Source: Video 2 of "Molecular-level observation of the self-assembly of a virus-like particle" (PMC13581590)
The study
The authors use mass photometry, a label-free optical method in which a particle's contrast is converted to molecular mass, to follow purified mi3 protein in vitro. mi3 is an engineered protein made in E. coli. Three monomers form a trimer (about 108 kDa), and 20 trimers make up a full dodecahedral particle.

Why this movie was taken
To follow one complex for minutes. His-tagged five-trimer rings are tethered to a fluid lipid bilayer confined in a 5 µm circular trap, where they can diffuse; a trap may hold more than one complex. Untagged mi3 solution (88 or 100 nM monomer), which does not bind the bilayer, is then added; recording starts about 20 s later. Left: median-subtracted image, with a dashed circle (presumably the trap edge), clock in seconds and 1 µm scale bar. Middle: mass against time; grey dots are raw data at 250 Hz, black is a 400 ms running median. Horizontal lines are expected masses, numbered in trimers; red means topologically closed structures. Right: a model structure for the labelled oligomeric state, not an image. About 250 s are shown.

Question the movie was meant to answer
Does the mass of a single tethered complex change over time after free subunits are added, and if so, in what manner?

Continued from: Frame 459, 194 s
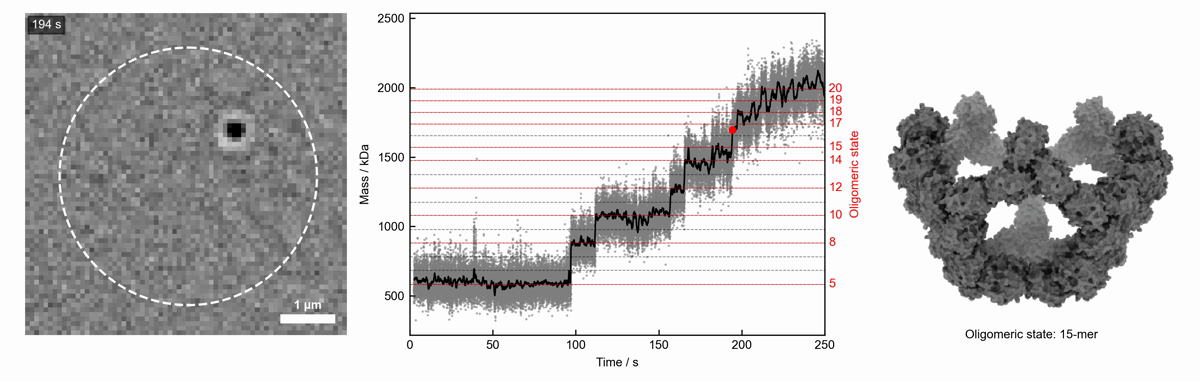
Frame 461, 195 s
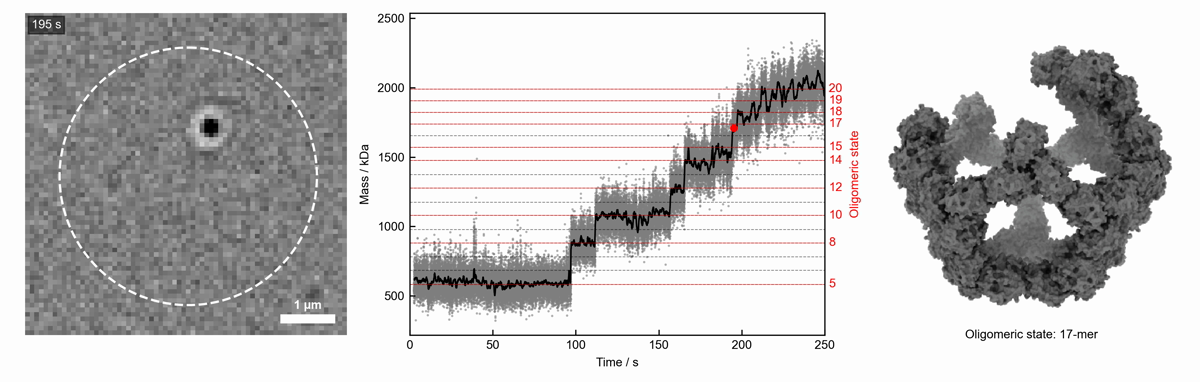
The complex has added about two trimers and is now probably a 17-mer. The steep rise has eased: over this second its mass stays slightly below the 17-trimer line, a shortfall well within the median's recent wobble. A brief 16-mer cannot be excluded, but nothing settles at the 16-trimer line. The model now agrees, drawing two trimers that bridge neighbouring free arms on the open rim and close a seventh pentagon.

This should be the last step needing a weakly held first trimer. On the unfinished cap, the next trimer can touch both a free rim arm and a trimer already in place, gaining two contacts at once, and so can the one after it. The twentieth would make three. Growth should therefore continue one trimer at a time, through 18 and 19.

The complex still moves about 0.4 to 0.6 µm between views, with no neighbour evident in the trap, favouring supply from solution.

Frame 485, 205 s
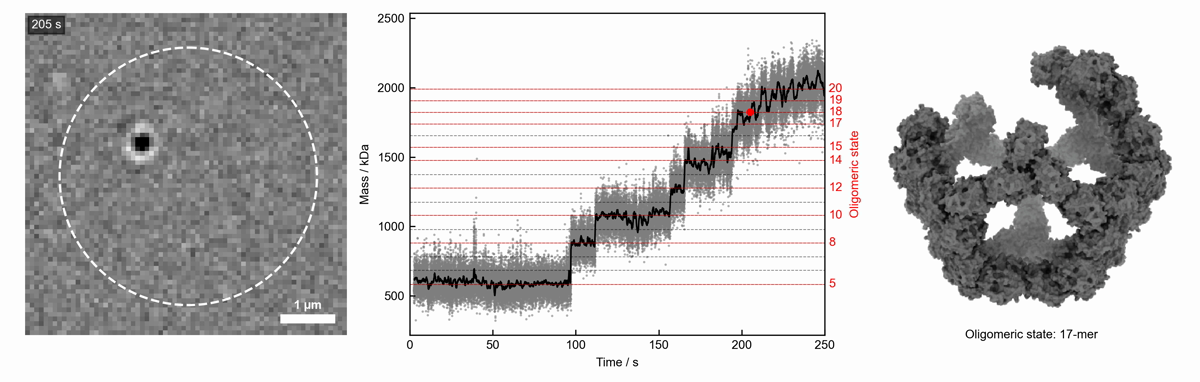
The complex gains about one more trimer and is now a 17- or 18-mer. Its mass climbs from near the 17-trimer line at 196 s to about the 18-trimer line at 198–200 s, slips back toward 17 at 201 s and then stays mostly between 17 and 18 until it regains the 18-trimer line at 205 s. A trimer that docked, left and returned would look like this, but such swings also arise as the complex moves across the trap. The model still shows a 17-mer, so the 18th trimer's arrival cannot be dated.

Either way this fits the expected change to one-by-one growth. On the unfinished cap, a new trimer can touch both a rim arm and a trimer already in place, closing an eighth pentagon with two contacts at once. The 17-mer offers two such sites, one beside each end of the new pair.

The complex still roams to the trap's edge, so the nearly closed shell stays tethered and mobile. Another particle appears about 1 µm from it near 204 s for less than a second, without any lasting mass step, so it did not join.

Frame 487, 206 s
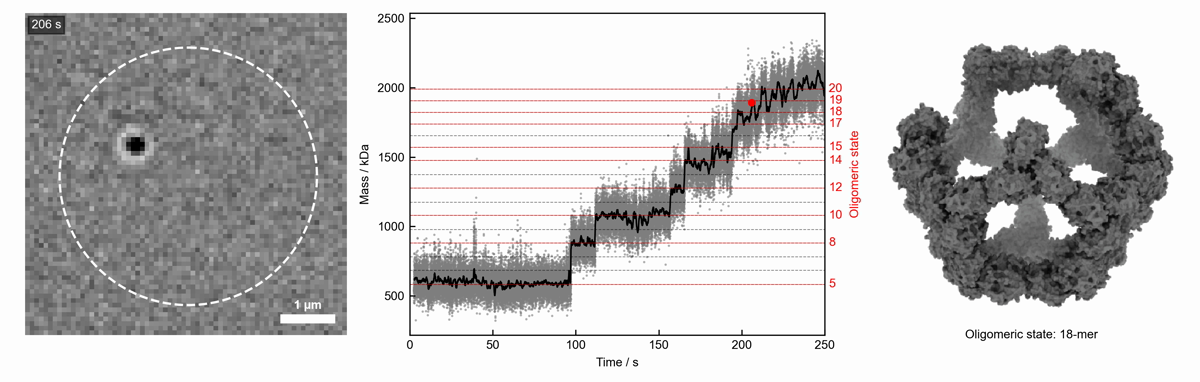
The shell is probably an 18-mer, or just becoming one. Over this second its mass climbs from the 18-trimer line to just below the 19-trimer line, but the plotted trace falls back below 18 within a few seconds, so a retained 19th trimer cannot be inferred. A trimer could dock and leave, but the swing is no larger than the median's wobble at this mass.

The model switches from 17 to 18 now. The mass had already visited the 18-trimer line several seconds earlier and averaged between 17 and 18 since, so the 17-mer may have lasted anything from about 3 to 10 s.

The drawn 18th trimer bridges a rim arm and its cap neighbour, merging the two adjacent vacancies into one opening edged by four free arms. Either vacancy could now accept a trimer with two contacts.

The complex still diffuses about 0.7–0.8 µm between views, with no distinct neighbour joining it, again favouring supply from solution.

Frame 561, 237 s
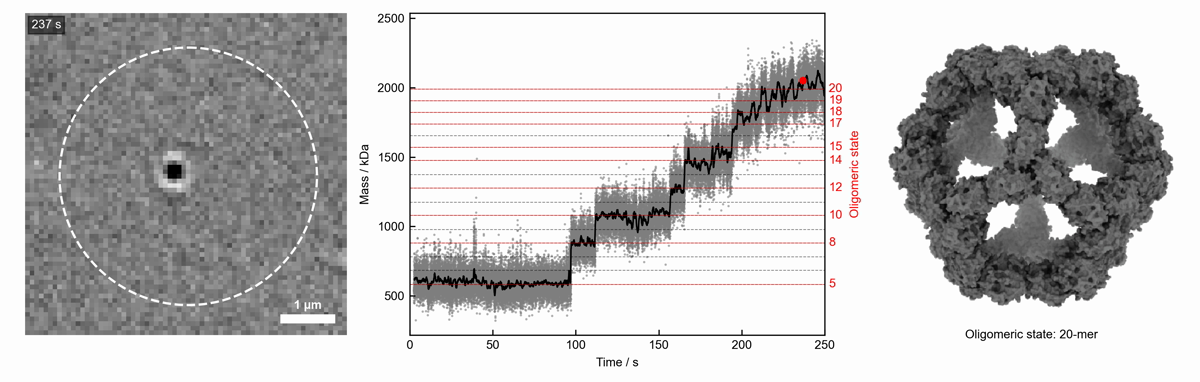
The shell probably closes during this interval: the 18-mer gains its last two trimers and becomes a complete 20-mer. Its mass falls to about 18 at 208–210 s, first reaches the 20-trimer level at 212–214 s, drops back near 18–18.5 at 215–217 s, and from 218 s stays mostly between 19 and 20.5. The low point at 215–217 s comes as the complex sits at the side of the trap where smaller assemblies also read light, so it need not mean that trimers left. The trend supports completion but not exact step times. The model changes to 19 at 217 s and to 20 at 229 s, whereas the mass already centres near 20 from about 218–220 s.

In the drawn geometry, the 19th trimer makes two contacts; the 20th makes three, completing 12 pentagons and leaving no free arms. Growth should therefore stop.

The shell still roams freely. Of the faint spots seen apart from it, one keeps reappearing at the same place near the trap's edge, so it is probably a stuck particle rather than a diffusing neighbour. Others appear at changing places. None is seen merging with the shell.

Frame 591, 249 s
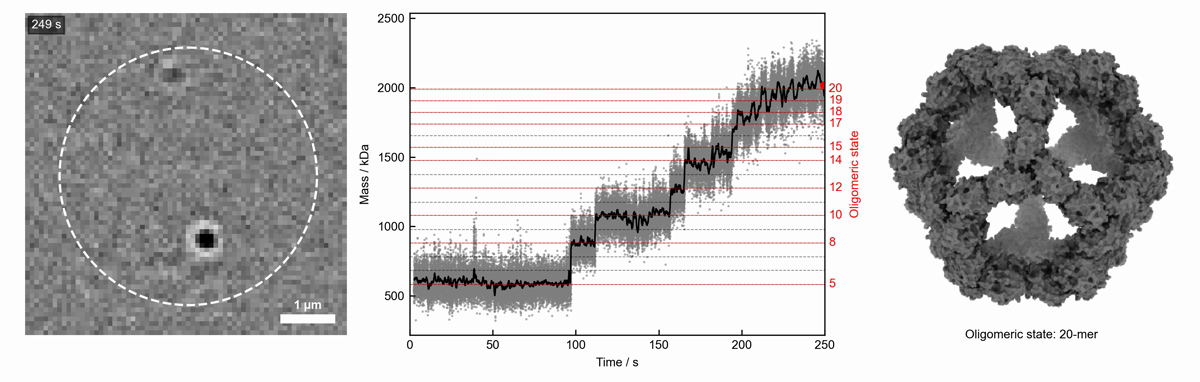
The shell holds as a 20-mer, consistent with a closed cage that has no free arms for more trimers. Its mass stays on or above the 20-trimer line, by about one line spacing at 239 s and nearer one and a half at 246 s, and returns to the line by 249 s. That reversible excess is probably measurement wobble rather than added trimers, since readings at this mass swing by more than a trimer as the complex moves. About 12 s without lasting gain, while free mi3 is presumably still present, supports completion, but mass alone cannot prove that the shell is closed or free of defects.

The complex still moves up to nearly 2 µm between views, so completion has not pinned it. The faint spot about 3.1 µm away at 249 s sits at a place near the trap's edge where a spot also appears at 238, 242 and 246 s, so it is probably an immobile particle, not a neighbouring ring.

Overall, one ring waited nearly two minutes in free subunits, then grew to a full shell in roughly two minutes more. It paused most clearly at 8, 10 and 12 trimers; the steps beyond 15 are less well resolved. Ring closure probably makes each gain hard to reverse.

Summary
Mi3 builds its cage from trimers, each able to bind three neighbours. A tethered five-trimer ring grows, most simply by taking up mi3 from solution. A trimer held by one contact probably leaves quickly, whereas trimers that close a new pentagon hold each other in place. The study's other movie supports the first point: on small open oligomers, an extra trimer stays only about 0.1–0.5 s.

The ring stayed a 5-mer until 97 s, almost two minutes after mi3 was added, then became an 8-mer within about a second. About a second before that jump it briefly read one trimer heavier. It held as an 8-mer until about 111 s, as a 10-mer until 156 s and as a 12-mer from about 157 to 165 s. It was near 14 trimers until about 181 s and near 15 from 184 s, then climbed to about 17 at 194–195 s and 17–18 by 198–205 s. Single additions became likely after that, but the median wobbled by more than a trimer. The mass first touched the 20-trimer level at 212–214 s, centred near it from about 218 s and stayed around it to the end, with no lasting further gain, as expected for a closed shell. The complex diffused throughout.

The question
Yes. The complex's mass rises from five to about 20 trimers, in abrupt steps separated by pauses. The movie answers this clearly up to 12 trimers: lag (3–97 s), jump to 8 (98 s), pause (99–110 s), 10-mer (141–156 s) and 12-mer (157–164 s). The 14- and 15-mer levels (165–194 s) are reasonably supported. The later steps (195–249 s) are only partly answered, because wobble spans neighbouring states and the model sometimes leads or lags the mass. Part of that wobble follows the complex's place in the trap: within one plateau it reads several per cent lighter on one side, which also accounts for most of the 10-mer's dip at 131–144 s. No lasting loss appears. Mass matches the closed structures without proving their shape, and the trace cannot distinguish single-trimer arrivals from small preformed oligomers. This is one complex, so it gives no typical rates.

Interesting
1. The first step took longest: the ring waited about 117 s in free mi3, but later waits were 45 s or less. Closing the second pentagon, which needs three trimers rather than two, may be the main barrier. I am moderately confident, since one wait could be chance. Measuring waits for many rings at several mi3 concentrations would show how steeply this step depends on supply.

2. The 10-mer waited roughly 45 s, the 8-mer about 14 s and the 12-mer about 8 s, although the 10-mer should have more notches than the 8-mer. Chance is likeliest; strain or misfit at the rim is a speculative alternative. Wait distributions across many complexes would separate these, since chance alone predicts average waits that follow the number of sites.

3. The ring twice read about one trimer heavier for a second or less, at 39 s and at 96 s, just before growth began. These could be failed dockings, but a second spot lay within about 0.4–1 µm around both, so overlap is at least as likely. My confidence is low. A trap holding a single ring, with and without free mi3, would show whether such visits need subunits in solution.

